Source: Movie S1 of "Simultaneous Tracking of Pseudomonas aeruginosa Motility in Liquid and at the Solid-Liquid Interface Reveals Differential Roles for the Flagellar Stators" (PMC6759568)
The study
The authors build a label-free microscope that combines 3D digital holography in the bulk liquid with 2D imaging at the glass surface, and use it to compare the motility of wild-type P. aeruginosa, a rod-shaped bacterium with a single polar flagellum, with mutants lacking flagellar motor stators.

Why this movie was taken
It is part of the basic description of surface imaging, using wild-type cells (strain PAO1). Log-phase bacteria were diluted in LB, put in a sealed chamber between two glass coverslips and imaged at 37°C with a 60x oil objective, generally within 5 min of loading. This is a single panel of differential interference contrast (DIC) focused at the glass surface. There is no dye or fluorescent marker; bright and dark sides of each cell come from the optics. The clock is printed top left, running from 0.000 to 4.344 s, about 24 ms per frame. Scale bar 3 µm.

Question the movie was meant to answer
What do individual cells at the glass surface do over a few seconds, and can the position and orientation of each cell body be followed?

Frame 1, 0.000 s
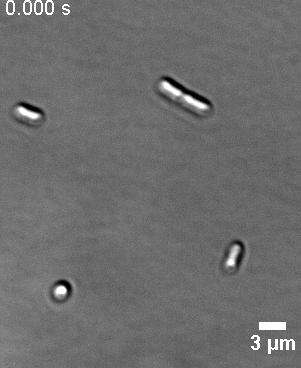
Wild-type *P. aeruginosa* is a rod driven by one helical flagellum at a single pole. Its rotary motor draws on the proton gradient through two stator sets, MotAB and MotCD, and can turn either way, so the flagellum pushes or pulls the body. Retractable type IV pili also act at the poles, but over seconds only the flagellum would normally move a cell fast. Near glass, a cell may swim past, spin while tethered, or attach by a pole or along its side. These early contacts precede firmer attachment and biofilm growth, and the movie asks which of these each cell does.

Four cells are at or near the glass. Three lie flat, their full length in focus. The longest, about 6 µm, has a notch at mid-length, so it is probably a log-phase cell close to division, its two halves not yet separated. The two shorter rods, about 3 µm, look like single cells. The fourth cell shows a compact round outline, about as wide as the rods are thick; it is most likely a rod standing on one pole and seen end-on, though a truly rounded cell is not excluded. One frame cannot show whether any cell is anchored or which flagella are turning.

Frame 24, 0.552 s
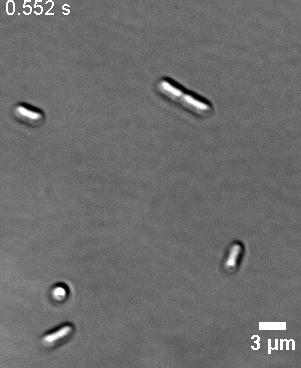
A fifth cell has swum in from outside the field and is now travelling along the glass, passing just beside the upright cell. It covers about 5 µm in the last 0.36 s, roughly 13 µm/s and mostly along its own long axis, while its neighbours hold position. This rules out bulk flow and is far too fast for pilus retraction, so its flagellum is almost certainly driving it. Free-swimming *P. aeruginosa* usually goes several times faster; drag near the wall or brief contacts may be slowing this cell. It enters faint and steeply angled, then gains contrast as its body swings to a shallower angle. It may be settling into the focal plane as the surface realigns it, but DIC contrast rises with such a change of angle even at constant height, so descent is only a guess. Whether the flagellum pushes or pulls is not visible.

The three flat rods keep both position and angle, which suggests attachment along their sides. The round cell shifts only about 0.3 µm as its outline goes from slightly oval to round, compatible with a pole-held rod straightening, by Brownian motion or a weak motor.

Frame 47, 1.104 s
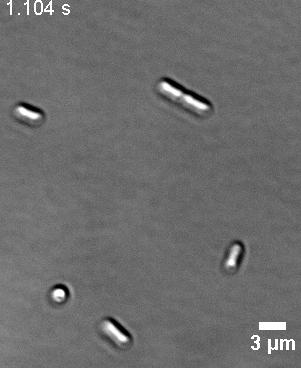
The swimming cell keeps travelling along the glass without attaching, and its path now bends into a clockwise arc. It covers about 7 µm in 0.55 s, again near 12 µm/s, while its body axis turns by roughly 75° in all. It stays in focus, so it is held close to the surface. Such curving is expected near a wall: the flagellum and body rotate in opposite directions, and drag against the glass on each gives a torque that steers the cell in a circle. A brief drag contact could also contribute.

The turn is uneven. Around 0.8 s the axis swings back by some 15° before the turn resumes and steepens, probably the body wobbling as it counter-rotates. The leading pole stays in front, so no reversal is evident, and the cell clears the upright neighbour without touching it.

The other four cells hold position and orientation for over a second, strengthening the case that they are attached.

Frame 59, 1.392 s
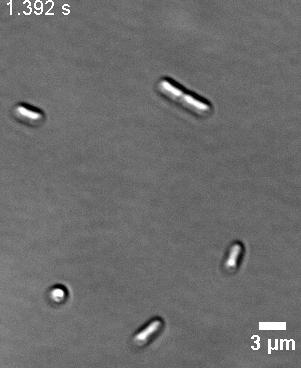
The swimming cell still drives itself along the glass but now turns sharply the other way, counterclockwise as viewed. It travels about 3.6 µm net in 0.29 s (12-13 µm/s) while its axis swings through roughly 80°. Its body stays aligned with its path and ends about one cell length ahead, so it is steering rather than pivoting about a fixed pole, and the same pole still leads.

This weakens my earlier wall-torque explanation as the main cause. A steady motor beside one wall should curve a cell in one sense, and a motor reversal would normally also back it up, which is not seen. The bend radius, near 3 µm, is also tight for simple wall-induced circling. The turn comes in unequal steps, with small swings back, so intermittent drag of the body or flagellum on the glass, plus body wobble, is a better guess.

The flat rods remain fixed and the upright cell barely shifts, as expected if attached.

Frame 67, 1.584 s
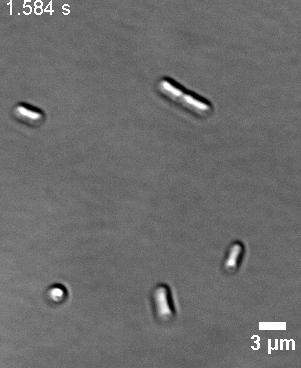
The swimming cell keeps curving counterclockwise but now moves faster, covering about 3.6 µm net in 0.19 s, or roughly 19 µm/s against 12-13 before. Over the same interval its outline broadens and softens, more than in the flat rods, so the body has probably shifted or tilted out of the focal plane. If that means it is lifting slightly off the glass, lower drag would explain the extra speed without any change in the motor, which fits my guess that contact had been slowing it. A stronger motor drive cannot be excluded.

Its axis turns by a net 60° or so in jerks, with swings back of about 5-10° between larger steps. These swings are consistent with the body wobbling as it counter-rotates against the flagellum, although frames 24 ms apart are too coarse to give the rotation rate. The same pole leads, with no reversal.

The flat rods remain fixed, and the upright cell leans by no more than its earlier small shifts.

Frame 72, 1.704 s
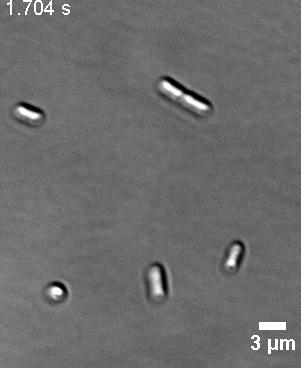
The swimming cell has stopped turning tightly and now runs nearly straight along the glass, at a sustained speed: about 2.2 µm in 0.12 s, or 18-19 µm/s. Its outline remains broader and softer than those of the flat rods. Faster, straighter travel with the body still slightly out of focus fits my guess that it has lifted a little and lost the contacts that slowed and steered it, although its height is not measured here.

The body axis still rocks by some 10-15°, swinging one way by 1.632 s, the other by 1.680 s, then partly back, with little net turn. Because the rocking outlasts the sharp turn, it is more likely wobble from body counter-rotation, probably with flagellar thrust slightly off the long axis, than steering by the glass. Sampling at 24 ms could alias its true rate. The same pole leads, with no reversal.

The flat rods stay fixed, and the upright cell makes only its usual small shift of about 0.2 µm.

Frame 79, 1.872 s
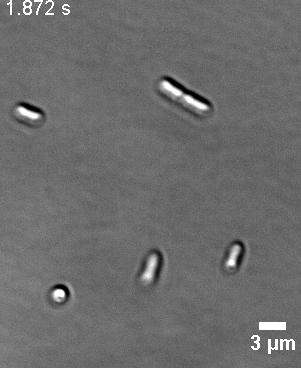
The swimming cell slows to about half its recent speed and loses alignment with its path. It covers about 1.7 µm in 0.17 s, roughly 10 µm/s, almost stalling in the first 24 ms as its axis jerks some 20° counterclockwise. The axis then swings back clockwise by about 45°, nearly half of that in the last frame, where the trailing pole goes one way and the leading pole the other. Net travel shows no reversal. Intermittent drag on the body or flagellum, plus off-axis thrust, would fit; a change in motor drive cannot be excluded.

The outline narrows clearly only at the end, suggesting a change of height or tilt. Because slowing comes first, while the cell still looks broad, my idea that height alone set its speed is weakened.

The upright cell drifts about 0.4 µm, slightly more than before, as its outline becomes tighter and more symmetrical, probably a pole-held rod straightening. The flat rods stay fixed.

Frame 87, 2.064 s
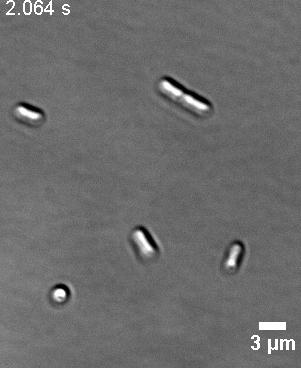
The swimming cell recovers its forward run and bends counterclockwise again, still driven along its long axis. It covers about 2.7 µm in 0.19 s, averaging 14 µm/s, while the axis turns by a net 45-50°. Nearly half of that comes in the first 24 ms and cancels much of the preceding clockwise swing, so that swing was probably a wobble extreme or a brief snag rather than a new heading. Afterwards the axis rocks back by roughly 10° at 1.968 and 2.040 s, each time followed by a larger counterclockwise step. This again suggests counter-rotation of a body pushed slightly off-axis, superimposed on a slower turn. The same pole leads.

The outline broadens again as the axis turns. Because DIC contrast and apparent width depend on cell angle, part of the narrowing I read as a change of height or tilt may have been optical. The trailing end remains softer than the leading end, so the body may be tilted.

The other four cells essentially hold position, as expected if attached.

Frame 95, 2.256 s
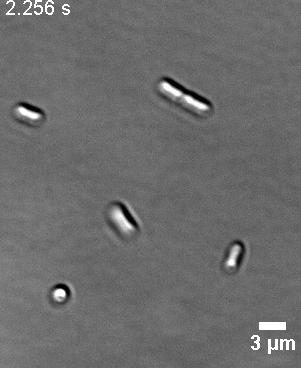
The swimming cell now makes steady forward progress while its body sweeps widely about the direction of travel. It covers about 3.5 µm in 0.19 s, back near 18 µm/s, but its axis first swings counterclockwise by roughly 40° by 2.136 s, then returns clockwise by nearly as much, in steps, by 2.256 s. The path sways the same way but only by some 20-25°, so part of each swing steers the cell and the rest is probably wobble: the body counter-rotates against a flagellum whose thrust is not quite along the long axis. The apparent cycle, about 0.2 s, may be aliased.

This suggests that the similar swing near 1.87 s was largely wobble rather than a snag, and that axis angle alone overstates how much the cell has steered. The body looks faintly bent or indented on one side, which could add to the wobble, though DIC shading may exaggerate it. The same pole leads, with no reversal.

The flat rods and the upright cell show no clear movement, even while the swimmer wobbles most strongly.

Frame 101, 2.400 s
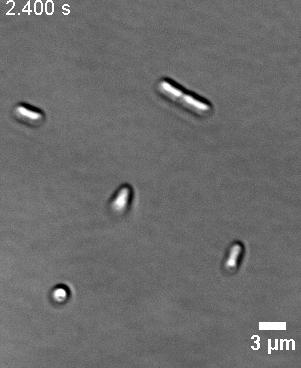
The swimming cell turns hard clockwise, slows, and now seems to be tipping up on its leading pole. Its axis swings by about 60°, mostly by 2.376 s, while its speed falls from roughly 20 µm/s to about half that. From about 2.35 s the leading pole barely advances, but the trailing pole keeps coming forward. The body's projected length shortens and its trailing end turns broad and soft, as expected if that end is leaving the focal plane while the leading pole stays near the glass.

Drag or a brief adhesive contact at the leading pole would explain this, with a flagellum pushing from behind as one possibility. Three frames cannot show that the pole is anchored, and simple out-of-plane pitching remains possible.

Because the clockwise swing that began after 2.136 s continued well past its starting angle, it was at least partly a real turn, not just the wobble I proposed.

The other four cells hold still.

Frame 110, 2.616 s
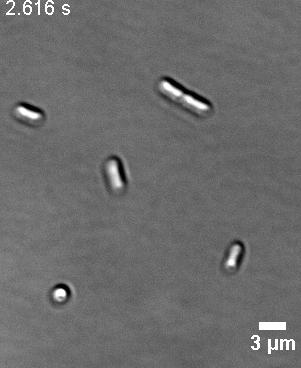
The swimming cell frees itself from its near-stall and drives forward again, so whatever slowed it was brief and did not become attachment. At first it crawls below 10 µm/s while its axis swings about 45° counterclockwise by 2.448 s. The broad, soft trailing end sweeps across farther than the sharper leading pole, as expected if a tilted body pivots about a dragging front end. The axis then rocks strongly, swinging counterclockwise to extremes at 2.496 and 2.568 s and back by some 20-30° each time, before it steadies; the body lengthens and both ends look alike, suggesting it has come down nearly flat. Speed climbs to around 17 µm/s by the end, with the same pole leading.

Recovery without backing up favours transient drag or weak contact, probably with the flagellum still pushing, over a motor reversal; a brief drop in motor drive is not excluded. Since the first swing undid most of the preceding clockwise turn, I overstated that turn as steering.

The attached flat rods and upright cell do not move.

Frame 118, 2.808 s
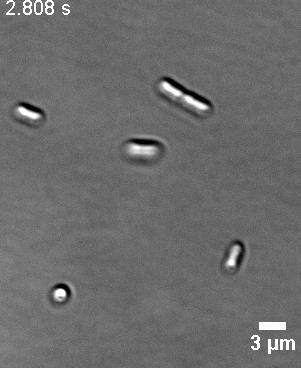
The swimming cell makes its fastest run so far while wheeling clockwise. It follows roughly 4.5 µm of path in 0.19 s (about 23 µm/s), and its axis turns by about 100°, some 80° of that by 2.736 s. After a near-pause, the rest comes in the last frame. The path bends with the body and the same pole leads, so most of this is real steering rather than wobble, with no reversal.

Around 2.69-2.71 s the body's projection shortens and its leading end goes soft while the trailing end stays sharper, the opposite of the tilt near 2.40 s. The leading pole has probably pitched off the glass. By 2.808 s both ends match again, but the body is broad and banded, as expected of a nearly level cell just outside the focal plane. Faster swimming as it lifts supports reduced wall drag, though a stronger motor remains possible. An off-axis flagellum pushing a pitching body could cause so tight a turn; snagging alone fits poorly because speed stays high.

The attached cells do not move.

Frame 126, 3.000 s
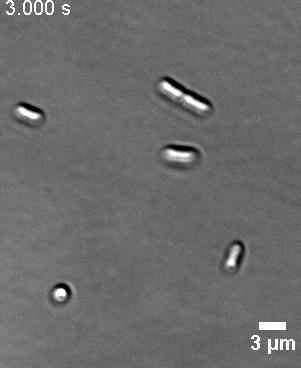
The swimming cell stops wheeling and drives almost straight past the dividing cell, about 4.1 µm in 0.19 s. This averages 21-22 µm/s, a little slower around 2.9 s and faster by the end, so the high speed outlasts the sharp turn. The body is still broader and softer than the attached rods, which fits swimming with little wall contact, though its height remains unmeasured.

Its axis rocks by about 10-25° between extremes, clockwise near 2.83, 2.90 and 3.00 s and back in between, with little net turn. The flank that looks hollow at 2.904 s bulges at 2.952-2.976 s and is nearly straight again by 3.000 s. A slightly curved rod rolling about its long axis could do this, which would suit wobble by counter-rotation. However, the flank bulges just when the axis has swung counterclockwise, and DIC shading changes with body angle, so rolling and shading cannot be separated here. The true roll rate may be aliased. The same pole leads.

The attached cells hold still as it passes.

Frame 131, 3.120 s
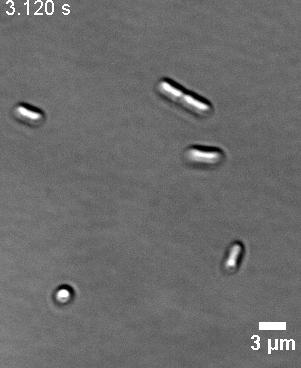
The swimming cell keeps running almost straight along the glass, past the dividing cell, with the same pole leading and no sign of attachment. It covers about 2.8 µm in 0.12 s, but unevenly: roughly 0.4 µm per frame (17-18 µm/s), then more than 1 µm in the last 24 ms. That last step could be a brief burst as drag drops, but a single step could also reflect uneven frame timing, so I would not infer a change in motor drive.

The body axis rocks by some 10-15°, now changing sense almost every frame, while the path barely bends. The upper flank looks hollow at 3.048-3.072 s, bulges slightly at 3.096 s and is hollow again by 3.120 s. A slightly curved body rolling against its flagellum remains possible, but the bulge again coincides with a counterclockwise swing, so angle-dependent shading is not excluded, and any rolling is probably too fast for this frame rate to measure.

The upright cell, which had held within about 0.1-0.15 µm for more than a second, starts to shift again, by about 0.35 µm, as if its polar hold had loosened or the rod had begun to lean. The flat rods stay fixed, arguing against bulk flow.

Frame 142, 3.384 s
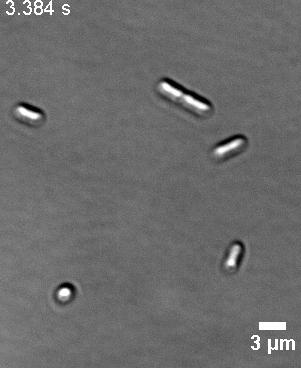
The swimming cell drops to about half its recent speed, 10-12 µm/s until 3.336 s, then recovers to nearly 20 µm/s, with the same pole leading and no reversal. Its axis first swings some 30° counterclockwise by 3.168 s while its path stays almost straight, the two poles moving in opposite directions across the path. It then rocks back slightly, swings to roughly 45°, with the path now following, and returns to about 25-30° as speed recovers. Wobble and real steering are therefore mixed again. The body passes the dividing cell without touching it, so collision did not slow it; transient drag on the glass is likely, though a dip in motor drive would look similar.

The outline narrows as the cell slows, which fits descent toward the glass. It stays narrow when speed returns, so height alone again fails to set speed.

The upright cell swings out by about 0.45 µm by 3.264 s, turning slightly oval, then comes more than half of the way back, supporting a pole-held rod that leans. The flat rods stay fixed.

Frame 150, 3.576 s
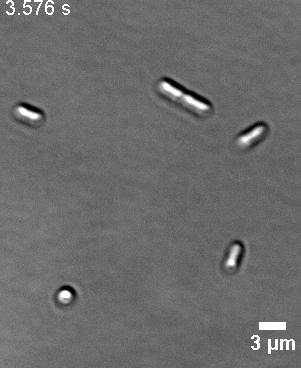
The swimming cell stalls for about 24 ms, then drives forward again, covering roughly 2.8 µm over the interval (about 15 µm/s) with the same pole leading. During the stall its centre hardly moves, yet its axis swings nearly 30° clockwise. The two poles move in opposite directions by similar amounts, so the body rotates about its middle, with no sign of one stuck pole. This argues against a polar anchor; off-axis flagellar thrust or brief drag along the flank seems likelier, though a momentary drop in drive cannot be excluded.

The axis then swings back counterclockwise by some 50-55° by 3.480 s as the cell accelerates, and returns about 20° clockwise as it slows. Net heading changes little, so most of this is wobble, while the path bends only gently.

The upright cell shifts about 0.3 µm and looks round again, as expected if a pole-held rod has straightened. The flat rods stay fixed.

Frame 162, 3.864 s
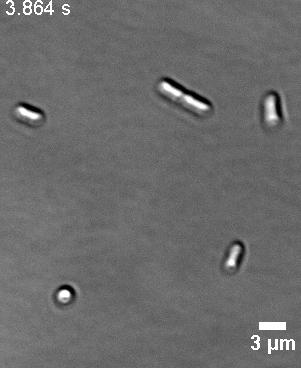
The swimming cell now steers counterclockwise along the glass. Its body axis swings through about 55-60°, half or more of that after 3.768 s, and by the end its path has turned to follow, so this is real steering and not only wobble. It covers about 3.6 µm net (roughly 12-13 µm/s), starting near 8 µm/s, surging to 25-30 µm/s between 3.672 and 3.720 s, then settling at 12-14 µm/s. Brief release from drag could explain the surge, but uneven frame timing could too.

After the surge the axis swings back clockwise by some 20° by 3.744 s, and the cell slips partly sideways, which again suggests off-axis thrust on a counter-rotating body. At 3.840 s the cell looks shorter and its trailing end softer and broader, then it lengthens again, so it may be pitching or rolling. The same pole leads, so a reversal is unlikely to have caused the turn; uneven drag is a better guess.

The flat rods stay fixed, and the upright cell shifts by less than 0.2 µm, as expected if attached.

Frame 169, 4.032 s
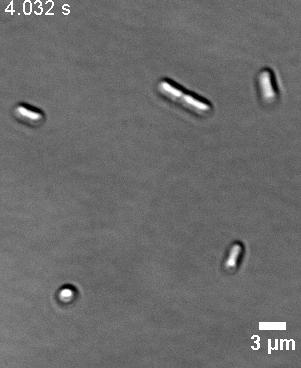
The swimming cell finishes its counterclockwise turn and runs nearly straight past the end of the dividing cell, still driven along its long axis with the same pole leading. It covers about 2.8 µm in 0.17 s (16-17 µm/s on average): roughly 10 µm/s at first, well above 20 by 3.936 s, and about 10 again in the last frame. As it slows and speeds up without backing up, intermittent drag remains likelier than a reversal, though uneven frame timing or varying motor drive could contribute.

Its axis tips slightly clockwise by 3.984 s as the body narrows and the trailing end flares, then swings about 15° counterclockwise, mostly in 24 ms, and broadens again. The path barely bends, so this again looks like wobble of a body counter-rotating against its flagellum, too sparsely sampled to time.

The upright cell shifts about 0.3 µm, mostly in the last frame, and becomes slightly wider, compatible with a pole-held rod leaning. The flat rods stay fixed.

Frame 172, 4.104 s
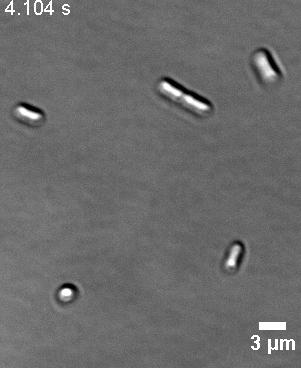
The swimming cell makes its fastest sustained run so far, covering about 2.1 µm in 0.07 s (close to 30 µm/s) with the same pole leading. All three steps are long, roughly 0.6-0.8 µm each, so a single mistimed frame is a less likely explanation than before. The body broadens and its ends soften while the attached rods stay sharp. It has therefore probably lifted a little off the glass and met less drag, although DIC shading changes with angle and a stronger motor drive remains possible.

The axis swings about 20° counterclockwise in the first 24 ms and then holds, but the path does not follow, so the cell travels obliquely to its long axis. This fits wobble of a counter-rotating body with thrust off-axis, and not yet a real turn. Its outer flank looks a little more hollow by 4.080 s, but that small change comes with the new body angle and is weak evidence of rolling.

The flat rods stay fixed, and the upright cell shifts only about 0.1 µm.

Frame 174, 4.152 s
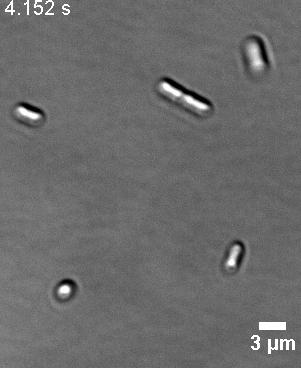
The swimming cell keeps up its fast run but slides obliquely, its body turning away from its own path. It covers about 1.5-1.7 µm in 0.048 s (30-35 µm/s), with both steps long and the same pole leading. Meanwhile its axis swings some 15-20° clockwise, undoing much of the last counterclockwise swing, so that swing was probably wobble. The path hardly follows, and by 4.152 s it lies some 35-40° off the long axis. A body sweeping around its direction of travel, pushed by off-axis flagellar thrust, would do this.

The body dims and its trailing end turns broad and soft while the attached rods stay sharp, so that end has probably pitched farther off the glass. High speed with more defocus again fits reduced wall drag, though motor drive is not measured.

The upright cell shifts about 0.4 µm, mostly in the last 24 ms, and turns slightly oval, as a leaning pole-held rod would. The flat rods stay fixed.

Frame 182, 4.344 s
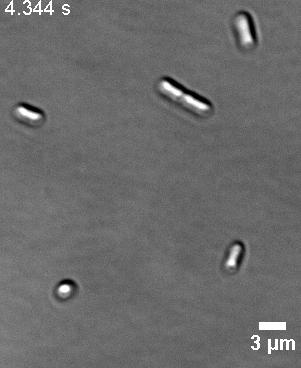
The swimming cell slows from its fast run and brings its path back into line with its body, as expected if it has come back nearer the glass and met more drag. It starts near 35 µm/s, falls to roughly 15-20, and barely advances in the last 24 ms (net 3.1 µm). Its body narrows and brightens by 4.224 s, although DIC shading changes with angle. The last step could be brief drag, a dip in drive or uneven frame timing.

Its axis swings some 20-25° counterclockwise by 4.224 s and returns by 4.320 s, while the path bends clockwise: wobble again, superimposed on a turn. The path therefore did follow the earlier clockwise swing late, so I dismissed that steering too readily at 4.152 s.

The upright cell shifts by 0.3 µm at most, and the flat rods stay fixed. Over about 4 s, the swimmer explored the surface without visible reversal or lasting attachment.

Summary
Wild-type *P. aeruginosa* swims with one polar flagellum, and nearby glass adds drag, steers the body or holds it. This movie shows these outcomes side by side. Three flat rods, one notched and probably near division, keep position and angle from 0 to 4.344 s, as expected of cells attached along their sides. A round-outlined cell, probably a rod held by one pole, wanders within about 1 µm and sometimes turns slightly oval. Its movement is intermittent: it holds almost still from about 1.87 to 3.00 s, then shifts repeatedly again.

A fifth cell enters before 0.55 s and travels roughly 65 µm along the glass, averaging about 15 µm/s and presumably flagellum-driven. It curves clockwise by 1.10 s and counterclockwise by 1.39-1.58 s, nearly stalls around 2.40 s, then wheels clockwise by about 100° at 2.62-2.81 s. It slows near 3.34 s, stalls briefly before 3.48 s, and reaches about 30-35 µm/s around 4.10-4.15 s. The same pole appears to lead throughout, without reversal or lasting attachment. Intermittent wall drag, changing height and off-axis thrust probably explain its uneven path, but motor output was not measured.

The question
The movie answers both parts clearly in the plane of the glass, for few cells. At the surface, cells either stay put (the three flat rods, 0.000 to 4.344 s), shift slightly in place (the round cell) or swim past while turning (1.704, 2.616, 3.576 and 4.344 s). Position and long-axis angle can be followed for every rod, including 20-50° swings of the swimmer between nearby frames. The answer is only partial for the upright cell, whose round outline gives no clear axis, and for tilt and height, which I inferred from defocus; DIC contrast and width also change somewhat with body angle. The flagellum is invisible, so attachment mode and push versus pull remain inferences.

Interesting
1. The swimmer turns both ways without backing up. One steady wall torque should favour one sense, so changing contact or height may steer it. In another strain, the slowest swimmers near glass (below 20 µm/s) also pause and alternate short clockwise and counterclockwise arcs, which wall hydrodynamics alone does not fully explain; friction partly due to pili is one proposal (PMC5155295). I am sure of the turns, unsure of the cause. Labelling the flagellum while recording height, and comparing non-reversing and *pilA* mutants, would test this.

2. The body swings about its path by 20-40°, more than the path itself bends, probably because it counter-rotates under off-axis thrust. One flank also looks hollow, then bulged, then hollow (2.904-3.120 s), as a slightly curved rod rolling would. I am moderately confident of the wobble but have low confidence in the rolling: the flank changes in step with body angle, and a cell merely spinning on the glass in the same study shows apparent bends of similar size. Imaging at several hundred frames per second with a membrane dye, and comparing straighter cells, would test it.

3. The round cell drifts about 1 µm yet never lies down or leaves, and it alternates between more than a second of near-stillness and renewed shifting. A polar hold, by pili or flagellum, that tightens and loosens is plausible; a rounded or loosely confined cell is not excluded. Lying down may simply need longer: most cells seen spinning on flagellin-antibody tethers stopped and attached along their long axis over 5-15 min (PMC6855561). My confidence is moderate. 3D imaging, plus *pilA* and *fliC* mutants, would distinguish these.

